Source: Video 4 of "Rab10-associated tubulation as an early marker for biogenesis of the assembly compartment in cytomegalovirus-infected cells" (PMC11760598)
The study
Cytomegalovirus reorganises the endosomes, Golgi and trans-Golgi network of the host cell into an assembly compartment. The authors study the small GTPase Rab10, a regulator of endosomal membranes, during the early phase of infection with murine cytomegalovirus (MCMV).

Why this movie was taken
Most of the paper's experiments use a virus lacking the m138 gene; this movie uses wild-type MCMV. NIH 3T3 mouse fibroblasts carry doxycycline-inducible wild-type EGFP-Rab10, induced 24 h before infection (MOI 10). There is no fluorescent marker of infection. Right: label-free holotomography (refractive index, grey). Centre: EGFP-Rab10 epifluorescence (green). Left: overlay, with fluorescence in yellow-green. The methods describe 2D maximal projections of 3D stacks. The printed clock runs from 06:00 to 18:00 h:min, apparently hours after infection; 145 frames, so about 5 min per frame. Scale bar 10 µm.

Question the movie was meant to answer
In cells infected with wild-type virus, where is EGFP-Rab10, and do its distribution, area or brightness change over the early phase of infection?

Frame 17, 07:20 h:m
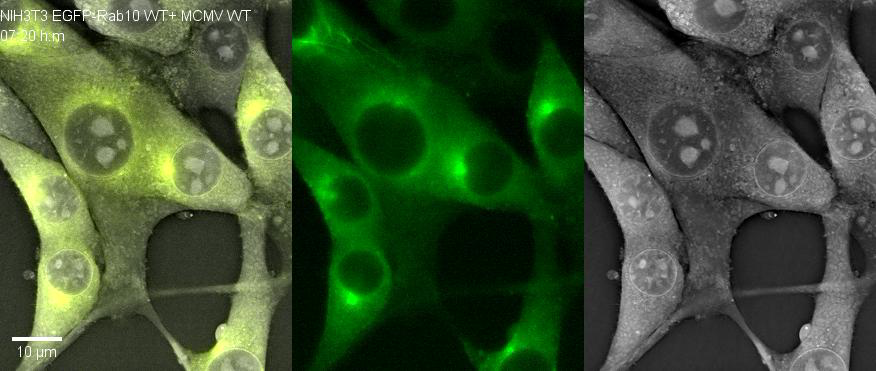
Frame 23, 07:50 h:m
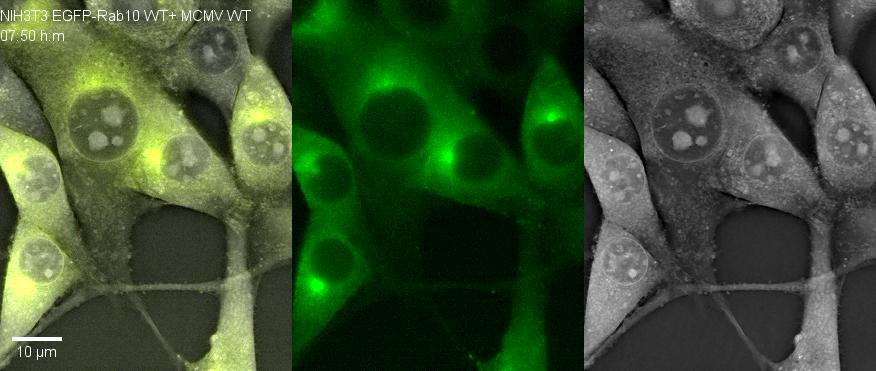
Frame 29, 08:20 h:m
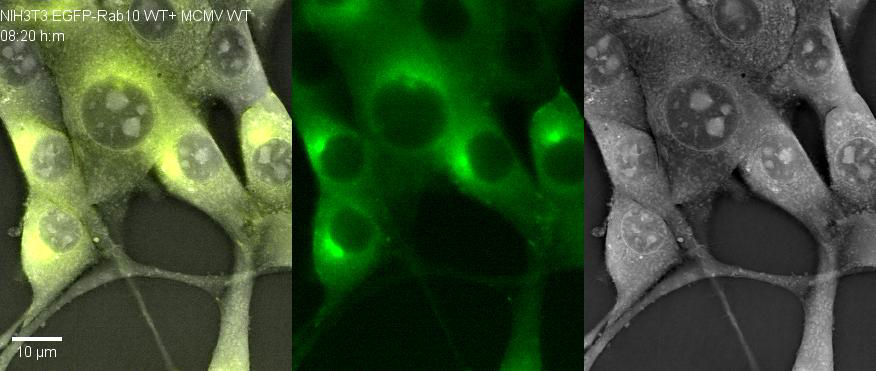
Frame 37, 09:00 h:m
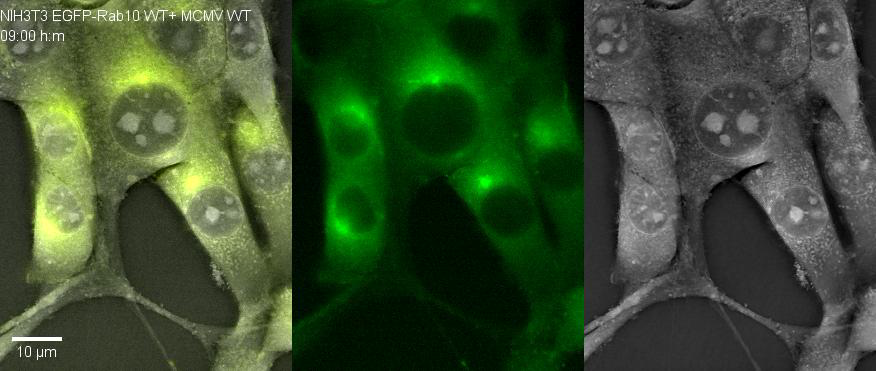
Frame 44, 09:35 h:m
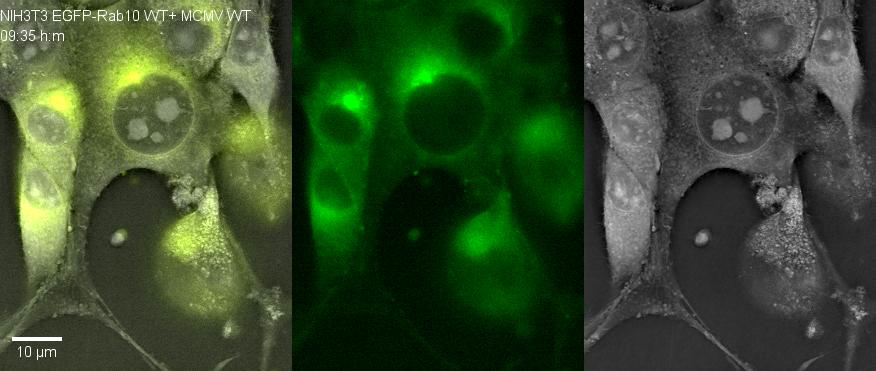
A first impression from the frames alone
Rab10 pool builds in two stages: gathering first, abundant tubules hours later, then a size plateau. Seen: the pool weakens to a minimum near 07:20, then grows almost steadily to about 150 µm² by 12:05 and holds without sustained growth to 18:00. The first clear tubule appears only at 10:25-10:30, and tubules become abundant from about 11:40, when the pool is near its final size. The core then lasts hours while tubules turn over within minutes. Inference: gathering and tubulation may be separately controlled steps, with tubule export or fission balancing import once a membrane supply or motor limit is reached. The background asks about distribution, area and brightness; it does not mention a tubulating phase. Caveats: one cell, display saturation from about noon, and focus.

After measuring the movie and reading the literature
Rab10 membrane store grows, then visibly sprouts tubules
In one mouse cell exposed to cytomegalovirus, a patch of Rab10-labelled membrane beside the nucleus grew for hours and then abruptly showed many short-lived tubules, but it kept growing for about two to four hours afterwards, and two of its neighbours showed tubules hours earlier from small patches.

What cannot be tested comes first: there is no mock movie, no infection marker, no unsaturated 3D data and no perturbation, so cause, mechanism and any link to the virus stay open. Everything below on sequence rests on one followed cell.

Cytomegalovirus gathers recycling-endosome membrane beside the nucleus. The first reader proposed that, in the central cell, Rab10 membrane gathers first, tubulates hours later, and stops growing at about 12:05.

Two of the three parts are seen in that cell. The pool shrinks to a minimum at about 07:20 (12 µm² above grey 130), then grows. A clear tubule appears at 10:30, perhaps short ones from 09:00, and many from 11:45; they change between five-minute frames while the core stays. Sharpness elsewhere in the field does not explain this, though a local height change could.

The 12:05 plateau fails at all five thresholds: area then is 59-65% of its later maximum, 90% comes at 13:45-14:10, and fitted bends lie at 13.8-15.8 h. Growth does slow, and a later levelling is visible. Clipping weakens both readings: it hides brightness, and halo can inflate area.

The order does not generalise even within this movie. Two neighbours show filaments at about 06:50-07:30 from small pools of 21-51 and 22-23 µm². The other three movies show pool growth in 3 of 3 and tubules in 0 of 3, at a display quality that makes this no true negative.

At the first burst the pool shifts from the nuclear cap towards a lower-right protrusion, so I favour tubules becoming visible, at about 50%. Against this, the protrusion was already there an hour earlier, and at 15:55-16:40 many tubules cross the nucleus with little displacement. A true rise in tubulation in this cell therefore remains a close rival at about 38%. The reader's import/export balance is untested and its premise, the early plateau, is not there.

The paper reports expansion from 8 to 17 h, interprets the domain as tubular recycling membrane and proposes defective termination of tubulation. Its plots for other cells rise until 15-16 h. SNX27-retromer tubulation is needed for Rab10 accumulation, which does not fit tubulation as only a later step. What is left as new is the timing of visible bursts in one cell, not found in six searches. Unsaturated 3D imaging of many marked infected and mock cells would settle it.

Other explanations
A. Real switch to tubulation in this cell during growth, from infection stage or cell shape (about 38%). For: sudden onset 11:40-11:50, second burst over the nucleus at about 16:00-16:40, no field-wide refocus. Against: 1 cell, no infection marker, 2 neighbours differ.
B. The reader's two-stage program with import/export balance at plateau (about 5%). For: order in the focal cell and slowing after about 14 h. Against: no plateau at 12:05 in 0 of 5 thresholds, early tubules in 2 neighbours, saturation forbids a flux argument.
C. Focus, height or display artefact for the onset (about 7%). For: widefield, clipping, local sharpness rises with the burst. Against: branching filaments over successive frames; far-field sharpness unchanged. For the levelling after about 14 h, clipping and cell shape are serious explanations.
D. Behaviour of overexpressed Rab10 regardless of infection: overlaps all of the above and cannot be excluded, as there is no mock movie; tubular Rab10-BioID2-HA is reported in its cell line and Rab10 TREs in HeLaM cells.

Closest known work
Nearest, opened: PMC11760598 (source): gradual Rab10 domain expansion, tubular interpretation, EHBP1 and PI(4,5)P2 dependence. Left as new: only the timing of visible tubule bursts within growth, in 1 cell.
PMC7516400 (opened, passages): at 6 hpi, cells with no Rab10 recruitment, a small aggregate, or an expanded aggregate; vesiculo-tubular inner compartment. Same: staged growth; differs: fixed cells.
PMC11445146 (opened, passages): SNX27:Retromer:ESCPE-1 tubulation is required for pericentriolar Rab10 accumulation, which does not fit tubulation as only a later step; differs: knockdown, fixed cells.
PMC11853475 (opened, passages): review; large tubular recycling endosomes are dynamic and short-lived; reorganisation begins at 5-7 hpi.
PMC8203412 (search abstract only): long Rab10-positive tubules in macrophages, not infection. PMC7948492, PMC9081326 (search openings only): tubular recycling endosomes, KIF13A.
6 searches showed no paper timing live Rab10 tubules in CMV infection; the search covers only open titles and abstracts.

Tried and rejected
A check measurements discarded (swapped x/y). Field-wide refocus as cause of the 11:45 burst: not supported by far-field sharpness; local refocus remains open. Repeated frames: none seen. Ridge counts before 07:45 as focal-cell tubules: rejected as contaminated by the neighbour. Off-nucleus position as a full account of tubule visibility: weakened by the 16:00-16:40 tubules over the nucleus. Brightness after noon not used, because of clipping. Absence of tubules in Videos 1-3 not counted as a negative.

